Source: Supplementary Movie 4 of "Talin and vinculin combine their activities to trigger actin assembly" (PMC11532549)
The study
The authors use purified mutant proteins that mimic stretched talin and activated vinculin, and test how they act on actin, alone and together. Talin TΔ1ΔAI lacks its autoinhibitory modules (R9 and R12) and one helix of R1, which exposes a vinculin binding site. Vinculin V1ab4 carries point mutations that release the head-tail contacts.

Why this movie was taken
To follow all three proteins at once at the level of single filaments. There are no cells. Pre-mixed talin (10 nM, 78% Alexa594-labelled) and vinculin (50 nM, 18% Alexa647-labelled) were immobilised non-specifically on PLL-PEG-coated glass, then 0.8 µM actin (5% Alexa488-labelled) was added. TIRF microscopy. Four panels, left to right: talin, vinculin and actin in grey, then the merge (talin red, vinculin cyan, actin green). Spots with both talin and vinculin are complexes containing several molecules. Printed clock 0 to 1080 s; 37 frames, so about 30 s apart. Scale bar shown, length not stated.

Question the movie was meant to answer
What does actin do over time at and around surface-bound talin and vinculin, and where are the labelled proteins relative to any actin seen?

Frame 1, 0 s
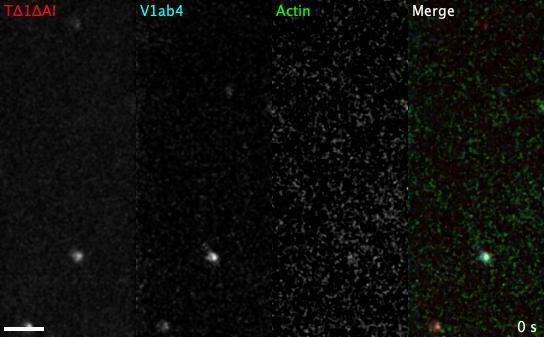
Talin and vinculin link integrins to actin at focal adhesions. In cells, force unfolds talin's helical bundles and exposes vinculin-binding helices; vinculin's head docks there, and its freed tail can bind actin, adding to talin's own actin-binding sites. Here mutations replace the force: talin TΔ1ΔAI presents a vinculin site, and V1ab4 has its head-tail contacts loosened, so the pair can assemble without tension, as relieved talin and vinculin do in cells [PMC7039207]. The experiment probes what such complexes do to actin themselves: start filaments, capture ones formed elsewhere, or alter their growth. Actin at 0.8 µM is above the known barbed-end critical concentration, so existing filaments should elongate, whereas spontaneous nucleation should be slow and rare.

At 0 s the complexes are already in place and no filament is visible. One bright spot contains both talin and vinculin, and a second, at the lower edge, has talin with weaker vinculin. A faint talin spot and a faint vinculin spot each lack an obvious partner, so some protein is probably uncomplexed. Because labelling fractions differ, brightness does not give stoichiometry. Most actin signal is diffuse speckle, probably monomers and camera noise, but a weak actin spot just above that noise already sits on the bright complex, so it may hold a little actin from the start. The lower-edge complex has none. A third, faint site at the opposite side border also shows vinculin with weak talin and actin.

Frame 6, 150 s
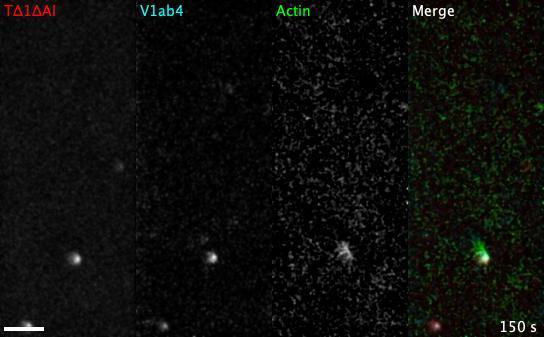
Actin has begun to build up at the talin-vinculin complex, and by 150 s a short, broad tuft projects from it: one short filament wobbling during exposure, or a few filaments. The weak actin spot already on the complex stays faint through 120 s, and the tuft, a little under half a scale bar long, appears within the last interval. Talin and vinculin remain a compact spot at one end, with no clear signal along the actin, so the complex looks like an anchor from which actin projects.

Actin at the site for two minutes before any filament favours nucleation, perhaps because clustered actin-binding sites hold monomers or short oligomers together. Whether active vinculin alone starts filaments is disputed: isolated tail does in some assays, but talin-peptide-activated full-length vinculin did not [PMC7682986]. Capture is not excluded: an actin patch appeared at the side border at 120 s and was gone by 150 s, so preformed actin can drift in. Filaments settling into the TIRF field could also explain the sudden jump. The talin-rich spot at the lower edge has gained no visible actin, and a small talin-vinculin spot that landed near it at 90 s lost its talin by 120 s and was gone by 150 s, also without actin.

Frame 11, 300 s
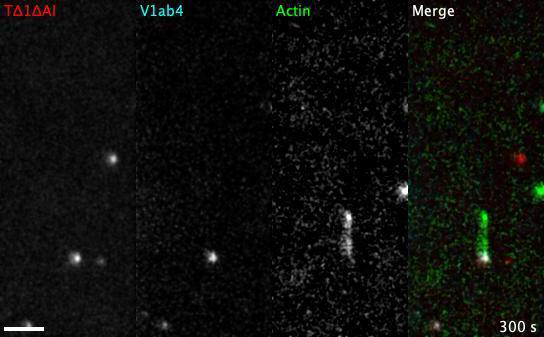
The actin anchored at the talin-vinculin complex is now elongating as one thin filament. It grows from just under half a scale bar at 150 s to about 1.1 by 300 s, roughly 0.45 bar per 100 s, while talin and vinculin remain compact at its base. It is too thin to resolve separate strands, so a single filament is the simplest reading, though two or more lying together would look alike. The free part leans and straightens between frames, which broadens it in some exposures, so the complex probably tethers one end while the rest fluctuates; some of the latest gain, and the brighter tip, may reflect actin moving nearer the glass in the TIRF field.

At 0.8 µM actin, pointed ends should barely grow (in other assays they are mostly paused and grow only sporadically [PMC4375888]), so a barbed end probably drives this. It could be at the free tip or held at the complex with subunits inserted there; no mark on the actin yet distinguishes these. Sustained growth makes settling alone unlikely, but nucleation versus early capture remains open.

An actin patch at the side border, present since 240 s, lacks detectable talin or vinculin. A new talin spot lacks both vinculin and actin.

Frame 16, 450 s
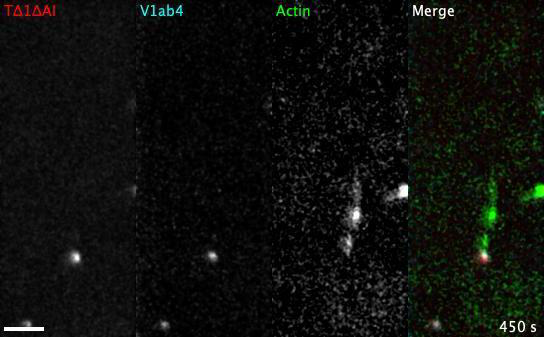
The complex still holds the base of the filament while actin is added farther out, and total length nearly doubles. Visible growth is uneven: the contour stays near 1.2 scale bars from 330 to 390 s, reaches 1.5 at 420 s and about 1.9-2.1 at 450 s, so the tip may leave and re-enter the TIRF field. The bright actin node that formed the tip at 300 s stays one scale bar from the talin-vinculin spot. The end beyond it hooks to one side at 390-420 s and extends well past it by 450 s. If the node is a fixed point on the filament, it is a mark showing that growth lies beyond it, favouring a free, outward-facing barbed end over insertion at the complex. A node merely stuck to the glass or crossing the TIRF field would weaken that. It has no detectable talin or vinculin; a loop, an overlapping short filament or a chance cluster of labelled subunits may explain its brightness.

A faint talin spot with vinculin also appears over the base of the filament, about 0.4 bar from the main complex: vinculin from 330 s, with talin clearer from 360 s. It was absent before the filament reached there, so it may be a small complex bound to the filament, or one landing on the glass beneath.

The mobile talin spot overlaps a faint actin patch at 360 s; the talin is gone by 390 s while the patch remains, so that contact was brief. The edge patch, now extending filaments, has talin beside it from 390 s. The lower-edge complex still lacks actin.

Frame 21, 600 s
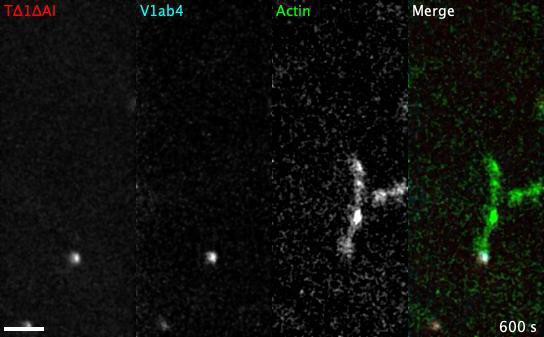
The complex still anchors the filament at one end, and growth continues at the far end, from about 2 to 2.5 scale bars. The node swings sideways by a fraction of the scale bar while keeping the same distance from the talin-vinculin spot. It therefore rides on the filament and is not fixed to the glass. With no measurable insertion between complex and node, and the gain lying beyond it, a free outward-facing barbed end becomes more likely.

The visible tip drops back at 480 s and then advances in each frame, as expected if the end briefly left the TIRF field. The faint distal arm becomes continuous and bright by 480-510 s, reaching the brightness of the basal part, and then holds that level. Actin per unit length does not keep rising, so this is probably the arm settling nearer the glass, with no sign that filaments are accumulating. The main talin and vinculin spot does not spread along it; the faint basal talin spot remains, with its vinculin weakening.

The filaments from the edge patch extend too, but the patch's bright end and talin are no longer visible, perhaps having moved out of view. The lower-edge complex remains without clear actin.

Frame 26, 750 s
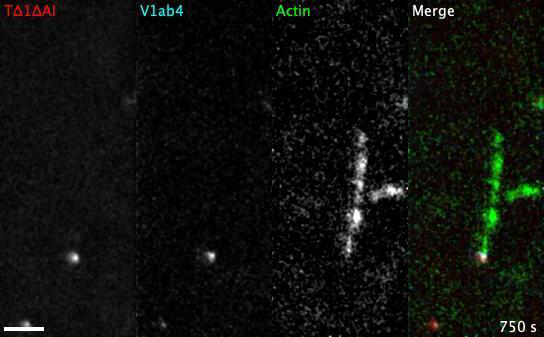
The filament resumes lengthening while the talin-vinculin complex keeps holding its base. The tip stays put until about 660 s, then advances in steps, mainly at 690 and 750 s, gaining about half a scale bar. The node keeps its distance from the complex, and fainter bright and dim stretches beyond it also keep their positions relative to the base. Such fixed speckles are expected when only one actin in twenty is labelled, and they show that old actin stays put while new actin is added at the tip. That again favours a free barbed end pointing away, although some apparent steps may be the end settling into the TIRF field. Actin brightness is similar near the base and in the outer part, as expected for one filament throughout. The basal segment narrows as it straightens, perhaps because it wobbles less during each exposure.

Vinculin signal weakens relative to talin at both this complex and the lower-edge one. Loss at two sites suggests Alexa647 bleaching, though vinculin release is possible; anchorage persists either way. The lower-edge complex still has no clear visible actin.

At the side border, a site with talin, vinculin and actin brightens at 720-750 s. All three have flickered there since the start, so it is probably a second complex holding actin, though no filament is seen to grow from it. The neighbouring side filaments move without clear net growth.

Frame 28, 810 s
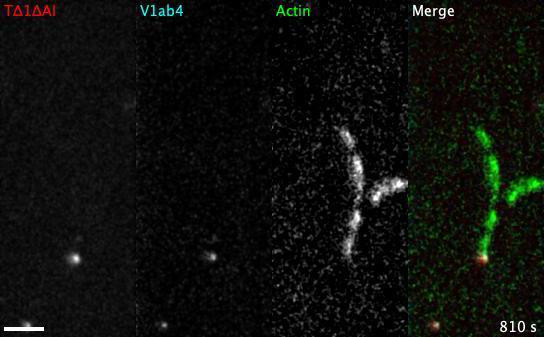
The filament mostly bends in this interval, while the talin-vinculin complex keeps its base fixed. It is nearly straight at 750 and 780 s, when a faint extension takes the tip to about 3.5 scale bars. By 810 s its distal half has swept to one side and the visible contour is 3.2, only about 0.2 more than at 750 s, so the faint end seen at 780 s has probably lifted out of the TIRF field. The base stays put while the far end swings, as expected for thermal or flow-driven motion of a flexible filament tethered mainly at one end. The node keeps its distance from the complex but dims and elongates as the basal segment brightens, so parts of the filament may be changing height in the TIRF field.

The neighbouring filaments also curl, without clearly lengthening or joining this one.

Vinculin dims at the active complex but reappears at the lower-edge one, still without visible actin, so bleaching alone no longer explains its losses; sparse-dye blinking or vinculin exchange could contribute. Vinculin also returns at the faint basal talin spot. At the side border, actin fades towards background while talin remains, so that complex persists without visibly growing a filament.

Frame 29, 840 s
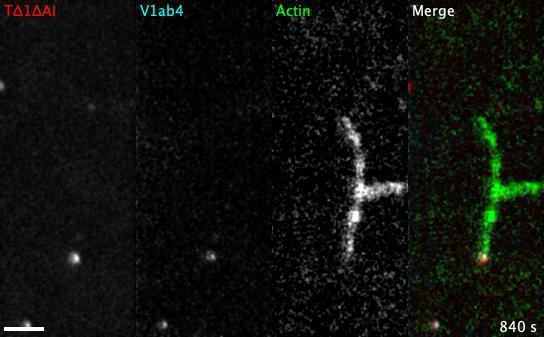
The filament anchored at the talin-vinculin complex has met the neighbouring filaments. Their curled end, separated from it by a narrow gap at 810 s, straightens and reaches its side by 840 s, making a T-shaped junction beyond the node. This is not a new branch: the side filaments were already there, and no branching factor was added. No talin or vinculin is detectable at the junction, so these proteins are unlikely to be crosslinking it, although a few unlabelled molecules could be missed. Simple contact or crossing is more likely, and TIRF cannot show whether the filaments truly bind. Some growth of the side filaments may have helped close the gap.

The main filament's tip gains about a fifth of a scale bar, partly perhaps by straightening. The node is compact and bright again at the same distance from the complex, so its earlier dimming was reversible. Two new talin spots lack visible vinculin and actin, and the lower-edge complex still has no visible actin.

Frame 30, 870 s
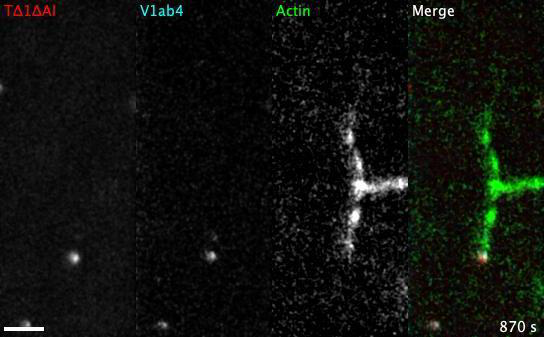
The side filaments stay in contact with the talin-vinculin-anchored filament for a second frame, so the meeting was more than a momentary crossing. Actin brightens at the junction and along the side arm, consistent with filaments overlapping there or lying closer to the glass. The contact sits slightly farther from the node than at 840 s. If that small shift is real, it suggests a contact that can slide, and not a fixed crosslink. Talin and vinculin remain undetectable there.

The main filament gains at most a fifth of a scale bar: its distal bend straightens and a faint outer end shows, so growth and straightening cannot be separated over one interval. The distal and basal segments become thin and patchy while the node holds its distance from the complex, so parts of the filament are probably fluctuating in height in the TIRF field.

The complex still holds the base, and its vinculin signal is slightly stronger, which again argues against simple bleaching. Vinculin at the faint basal talin spot is clearer too. The lower-edge complex still lacks visible actin.

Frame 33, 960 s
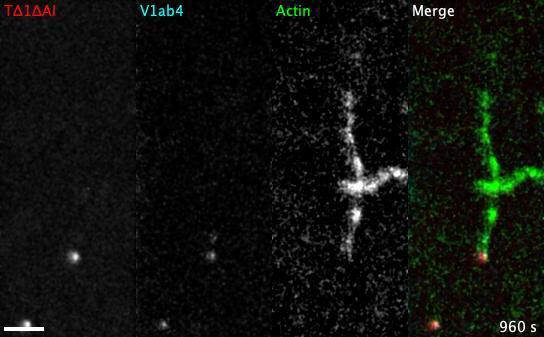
The side filaments now extend past the talin-vinculin-anchored filament, turning the T-shaped contact into a cross. They still end at it at 900 s, but a short stub projects beyond it from 930 s and persists at 960 s. Probably their ends grow or slide across, so the main filament does not act as a barrier. The contact shifts back and forth relative to the node, again suggesting crossing and not a fixed crosslink, and the side arm bows by 960 s.

The main tip advances by about 0.3 scale bar, to nearly 3.9, while the node keeps its distance from the complex. This again fits elongation at a free distal barbed end.

Vinculin dims at the anchor without loss of tethering. The faint vinculin spot on the basal filament persists, with weak talin beneath it, about 0.4 bar from the anchor; it may be a small complex on the filament's side, or one on the glass. At the lower-edge complex, talin rises by more than half at 930 s and stays high, so more talin has probably landed there, yet it still gains no actin. Two talin spots at 900 s lack actin and vanish by 930 s.

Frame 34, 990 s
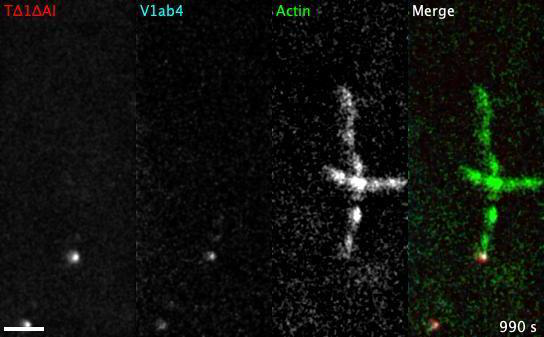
The side filaments are pushing farther across the talin-vinculin-anchored filament. Their projecting stub grows from about half to three quarters of a scale bar, while their other arm goes from bowed to straight. Straightening probably releases too little slack to account for the whole gain. The advance is over twice as fast as the main tip's recent average, although both draw on the same actin pool. Growth probably combines with sliding, or with an end entering the TIRF field. The main filament is barely deflected, and the crossing shifts slightly away from the node, so any binding there must be weak; its brightness fits summed actin from overlapping filaments. Talin and vinculin remain undetectable there.

The main tip advances slightly, while the node keeps its distance from the complex, again fitting distal growth. A dim gap beyond the node probably reflects height in the TIRF field, since the distal filament stays aligned.

Vinculin on the basal filament dims while the faint talin there persists, which fits a small complex whose sparse vinculin dyes fluctuate. The anchor retains both proteins; the lower-edge complex still lacks actin.

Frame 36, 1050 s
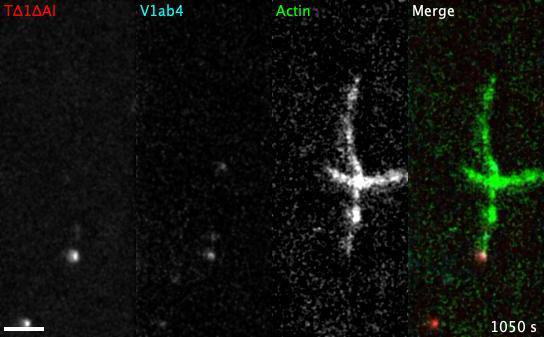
The talin-vinculin complex still anchors the filament, which gains about 0.2 scale bar over this minute, to 4.25, while its outer part bends sideways. The node keeps its distance from the complex, so distal growth remains the best explanation. The dim gap beyond the node fills in, supporting a height effect over actin loss.

The stub of side filaments hardly advances, which suggests its earlier surge was largely sliding or an end entering the TIRF field.

Vinculin now appears on the main filament just beyond the crossing and stays there at 1020 and 1050 s, without clear talin. Active vinculin tails can bind filament sides and bundle actin, so it may be filament-bound, but protein on the glass beneath is possible. The crossing existed long before, so this vinculin did not create it. At the basal site, faint talin stays throughout while vinculin disappears at 1020 s and returns at 1050 s, again like a small complex with blinking or exchanging vinculin.

Vinculin at the lower-edge complex falls by about half by 1050 s but remains visible. An actin patch appears nearby at 1020 s, without overlapping it, and is gone by 1050 s, when a faint vinculin spot without actin shows between the anchor and that complex.

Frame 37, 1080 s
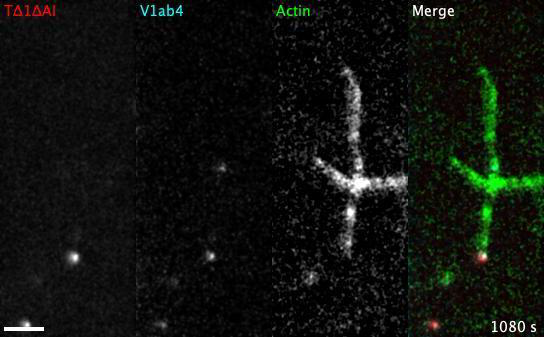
The talin-vinculin complex ends the movie still holding the base of the filament it has tethered since actin first extended there. The filament's tip hooks sideways and its contour gains roughly a quarter of a scale bar, reaching about 4.5, while the node keeps its distance from the complex. Distal barbed-end growth therefore remains the best reading, though nucleation versus early capture stays unresolved.

The crossing side filaments advance again, by roughly a third of a scale bar, and their stub now angles away from the crossing. Their progress is intermittent, probably combining growth, sliding and ends entering the TIRF field.

Vinculin beyond the crossing persists in place without clear talin, but the filament hardly moves there, so glass attachment cannot be excluded. The basal talin-vinculin spot remains faintly, with weaker vinculin.

An actin patch appears between the anchor and the lower-edge complex, on the site where vinculin showed without actin at 1050 s, now with weak talin too. That order could mean a complex landed and then recruited actin, but one frame of actin cannot establish this. Vinculin brightens again at the lower-edge complex, which never clearly gained actin, so containing both proteins does not guarantee activity.

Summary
Talin TΔ1ΔAI and vinculin V1ab4 are mutated to expose their binding sites, so they can form complexes without force and bring several actin-binding sites together. At 0 s the complexes sit on the glass with no filament, but one already carries a weak actin spot. A short tuft projects from it by 150 s. By 300 s this is a thin filament just longer than the scale bar, about two bars long at 450 s and 4.5 at 1080 s, a nearly steady 0.4 bar per 100 s. Its thinness and similar brightness along most of its length fit a single filament, though tightly paired ones cannot be excluded. Talin and vinculin remain compact at its base while the free part bends and swings, so the complex acts as a tether. A bright actin node stays one bar from the complex from 300 s onward while the filament lengthens beyond it, so growth is at the far end, probably a free barbed end. Filaments from a neighbouring edge patch touch it at 840 s and cross it by 930 s. A second talin-vinculin complex never clearly gains actin.

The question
Partly answered. Actin sits at a talin-vinculin complex, then a filament stays attached and elongates away from it (0, 150, 300, 450 and 1080 s). Both proteins mark the base, with no continuous signal along the filament; the exceptions are a faint talin-vinculin spot about 0.4 bar from the anchor (from 330 s) and vinculin beyond the crossing (1020-1080 s). Actin on the complex for two minutes before a filament favours nucleation. In the study's companion movies, an actin spot likewise sits on a complex before a filament extends (Movie 5), whereas a captured filament is already visible and long before it arrives (Movie 6); no such arrival is seen here. Still, 30 s sampling and drifting actin patches leave capture of a very short filament possible. A few complexes cannot give a frequency. This movie has no talin-only or vinculin-only control; with soluble proteins (Movie 2) both together give about twice as many or more filaments than either alone. Barbed-end orientation is inferred.

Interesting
The node, and fainter speckles farther out, keep their distances from the complex while the filament grows beyond them. So little or no actin is inserted at the base, and the complex probably holds the filament at or near its pointed end. The bar length is not stated, but the complexes' spots cannot be smaller than the resolution limit, which sets growth at about two subunits per second or more, far above the sporadic pointed-end growth reported elsewhere [PMC4375888]. Vinculin tail can also cap barbed ends [PMC3635976]; a complex capping this filament's barbed end should not allow such growth. I am fairly confident of distal growth, less of polarity. Two-colour actin added sequentially, or capping protein, would test it.

The lower-edge complex contains both proteins but never clearly gains actin over 1080 s, even after its talin rises at 930 s. Activity may require a certain number of molecules, a favourable stoichiometry, or actin-binding sites not blocked by the glass. Another complex, at the side border, flickers with actin from the start without visibly growing a filament, so holding actin and starting a filament may be separate steps. These causes are guesses. Measuring copy number by photobleaching steps across many complexes, and comparing oriented attachment, would separate them.

Vinculin appears on the filament beyond the crossing at 1020 s and persists, without clear talin. Vinculin released from complexes, or unbound from the start, may bind filament sides. Confidence is low, because protein on the glass could coincide with the filament. Moving the filament by flow, or using an actin-binding-deficient vinculin tail, would test it.

